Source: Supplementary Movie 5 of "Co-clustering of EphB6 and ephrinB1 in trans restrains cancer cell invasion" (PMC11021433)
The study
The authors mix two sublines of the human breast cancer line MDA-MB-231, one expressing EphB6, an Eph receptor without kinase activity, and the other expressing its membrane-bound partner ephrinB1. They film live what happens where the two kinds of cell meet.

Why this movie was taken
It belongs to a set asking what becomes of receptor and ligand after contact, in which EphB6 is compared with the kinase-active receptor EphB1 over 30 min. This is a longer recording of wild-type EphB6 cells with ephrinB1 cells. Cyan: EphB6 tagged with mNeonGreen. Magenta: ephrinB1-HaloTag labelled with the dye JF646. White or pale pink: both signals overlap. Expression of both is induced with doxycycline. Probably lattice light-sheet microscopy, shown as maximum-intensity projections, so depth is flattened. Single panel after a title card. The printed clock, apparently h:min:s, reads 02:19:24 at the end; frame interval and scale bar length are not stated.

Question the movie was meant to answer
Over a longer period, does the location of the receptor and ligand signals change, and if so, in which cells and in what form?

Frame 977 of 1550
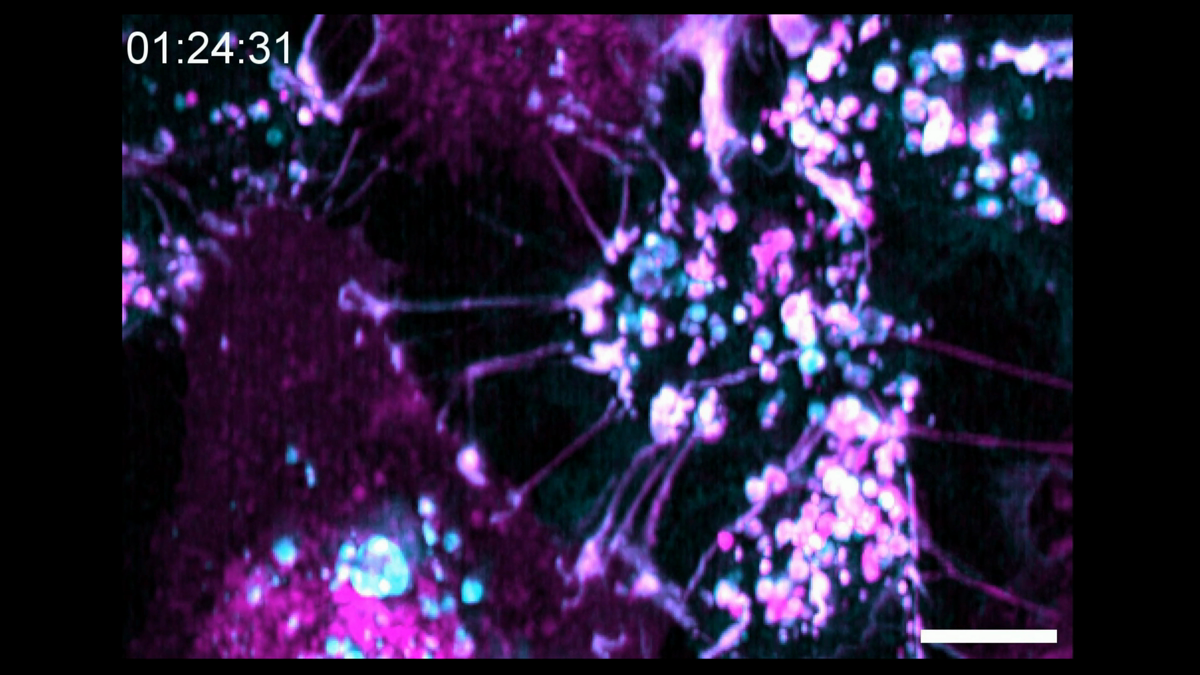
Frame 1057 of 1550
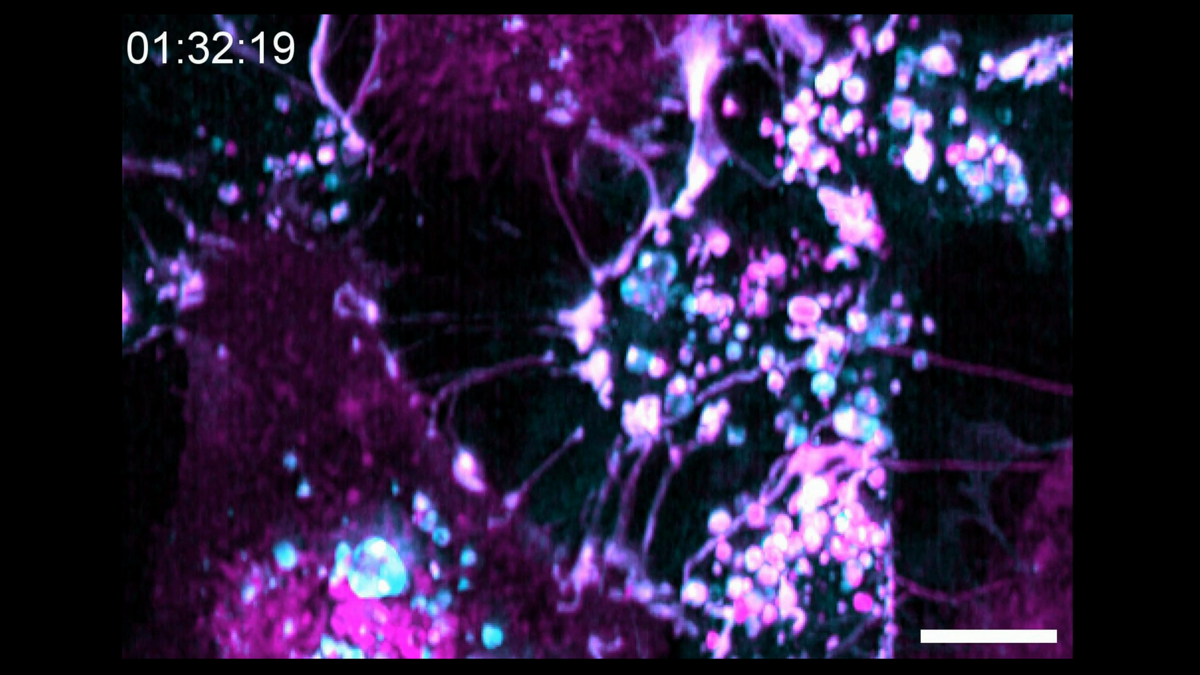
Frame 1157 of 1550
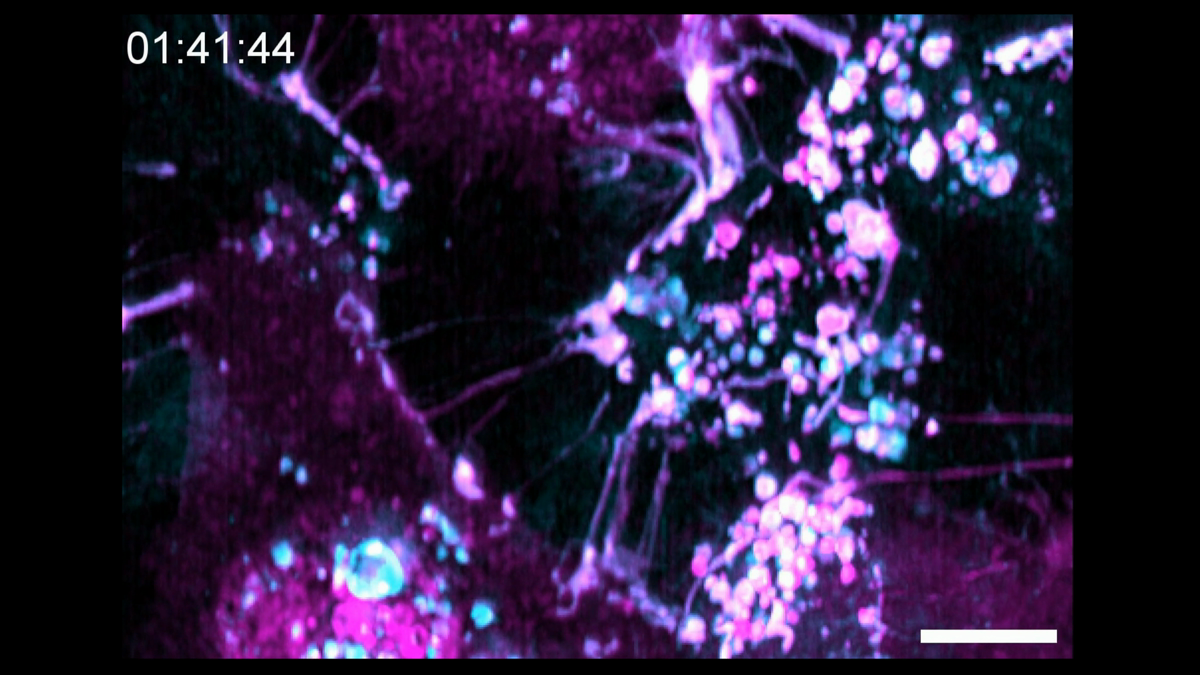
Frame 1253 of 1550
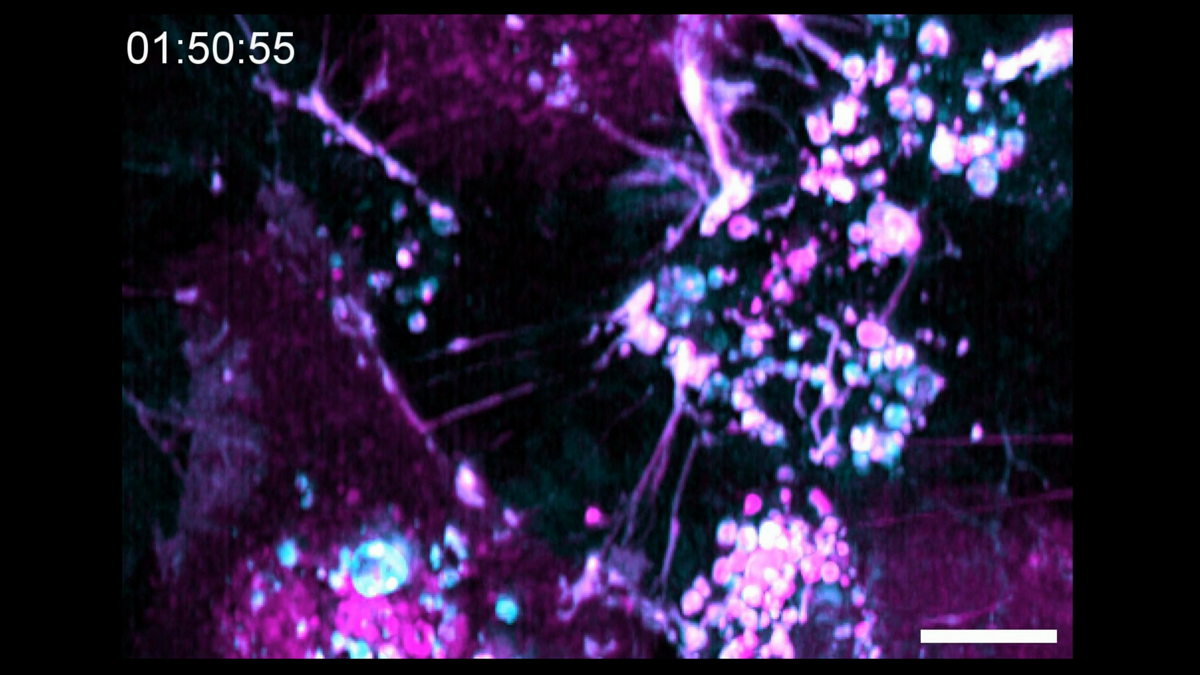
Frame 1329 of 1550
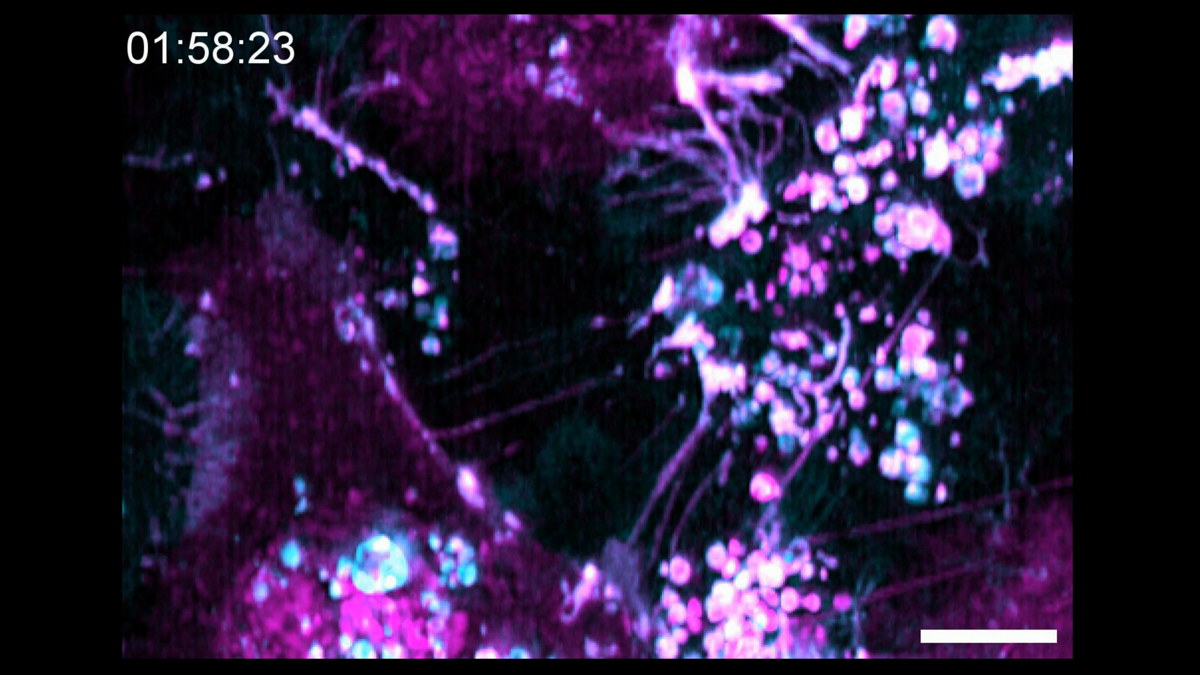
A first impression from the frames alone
A long dual-labelled strand gives way to a row of beads and short branches along the same path. From the recoil until about 1:33 a continuous dual-labelled process runs from the brush head to the vesicle groups. By about 1:37-1:45 its line is broken, and a row of roughly regularly spaced round bodies with short side rods lies along a similar path. The row is still there at 1:50. Membrane tubes under changed tension, or coated by scission machinery, can pearl into beads (established). The inference is that contact-derived membrane may be converted directly into vesicle-like bodies by pearling, without a visible bud at the cell edge. The earlier notes read these rods as endosomal tubules or surface membrane and did not treat the old process as their source. Vesicles could simply have lined up on the strand while it faded.

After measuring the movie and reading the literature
Older vesicles overlie a strand that stays intact
A strand that seemed to break into a row of beads stays continuous, and at least two of the beads are older vesicles that came to lie over it, so this movie gives no evidence that the tube turned into vesicles.

Two things could not be tested: depth, because the movie is a projection, and whether any body is closed off from the cell surface. What follows concerns one strand in one cell.

EphB6 cells in this co-culture hold membrane carrying both receptor and ligand, as long strands and as round vesicles. The first reader saw a strand apparently give way to a row of beads and proposed pearling. A row does form by about frame 1192, but the strand does not give way. Its dimmest point stayed at least 2.9 times above background in 52 of 52 frames, and at least 5.8 times in 22 of 22 frames after the row formed, with the parts under two vesicles left out. On one neighbouring fibre that visibly parts, the same kind of measure fell to background.

I counted seven round bodies along the row or at its ends at frame 1195. Two, in the middle, were separate vesicles above the strand as early as frame 1042 and lay 19-54 pixels from it in 27 of 27 earlier frames. Neither gained red or green signal on meeting it. Two more were already at its right end at frame 1114. Two at the left end also seem older, but their tracks are weak. One small body could not be traced: its track jumps onto a neighbour. So four of seven are clearly not new, and none was seen to form from the strand. A side rod also predates the row.

Some measurements lean the other way. The strand shortens from about 100 to 70 pixels and looks brighter, and one vesicle stayed within 9 pixels of it in 22 of 22 later frames, which could be real docking. The other did so in only 10 of 22. Shortening could be slackening as the brush head moves, but that cause is untested.

The paper cites this movie for bulk internalization and does not describe the event in the passages read. None of the five main figures shows it, nor do the supplementary pages viewed. Three of seven other movies, at sampled frames, showed no such conversion. The nearest paper opened reports vesicles pinching from EphB/ephrinB contacts (PMC6781437), a different event.

Verdict: older vesicles overlying a persistent strand. Conversion of the strand into the row is not supported; a small contribution at the left end is not excluded. Nothing is left as new.

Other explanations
(a) The whole strand pearls or is cut into the row. For: tubes can pearl (established); strand shortens. Against: strand persists 52 of 52 frames; V1 and V2 predate it. About 0.02.
(b) A vesicle docks on the strand. For: V2 within 9 px in 22 of 22 frames. Against: V1 only 10 of 22; no depth. About 0.3 for V2 alone; compatible with the best explanation.
(c) The strand's left end alone yields a small body, or is reabsorbed into its neighbours. For: path 100 to 70 px; one body unresolved, two weakly traced there. Against: slackening or foreshortening would look the same; no budding was seen. About 0.06 for a new body, about 0.2 for reabsorption.
(d) Splice or drift artefact. Against: frame-to-frame differences 9-19 without a jump. Under 0.02.

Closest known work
PMC6781437 (opened, passages) is the nearest paper opened: EphB2/ephrinB1 vesicles pinched off contact clusters into the responder cell, with Gulp1 and dynamin. Same: contact-derived vesicles in the receptor cell. Different: pinching at the contact, not beading of a strand. Source PMC11021433 (opened): same movie, bulk internalization. Not opened, abstract only: PMC5836524 (clathrin- and Eps15R-mediated trans-endocytosis) and PMC7018976 (model of beaded membrane nanotubes). What is left as new: nothing.

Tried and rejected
Splice test by frame differences: nothing. Kymograph along the path: strand persists, bluer bodies enter at about 1180-1190. Intensity gain at contact: none in R or G. Backward tracing of every blob at 1195: useful for 4 bodies, weak for 2, failed for 1. At 1114 and 1123 the automatic path strays onto a body at the left end, so lengths there are rough. In the control fibre, frames 991 and 1006 gave intermediate minima (12 vs 6, 30 vs 7) because the path end lies by the already parting tip. Frames 1255-1387: too crowded to follow the strand; no claim.

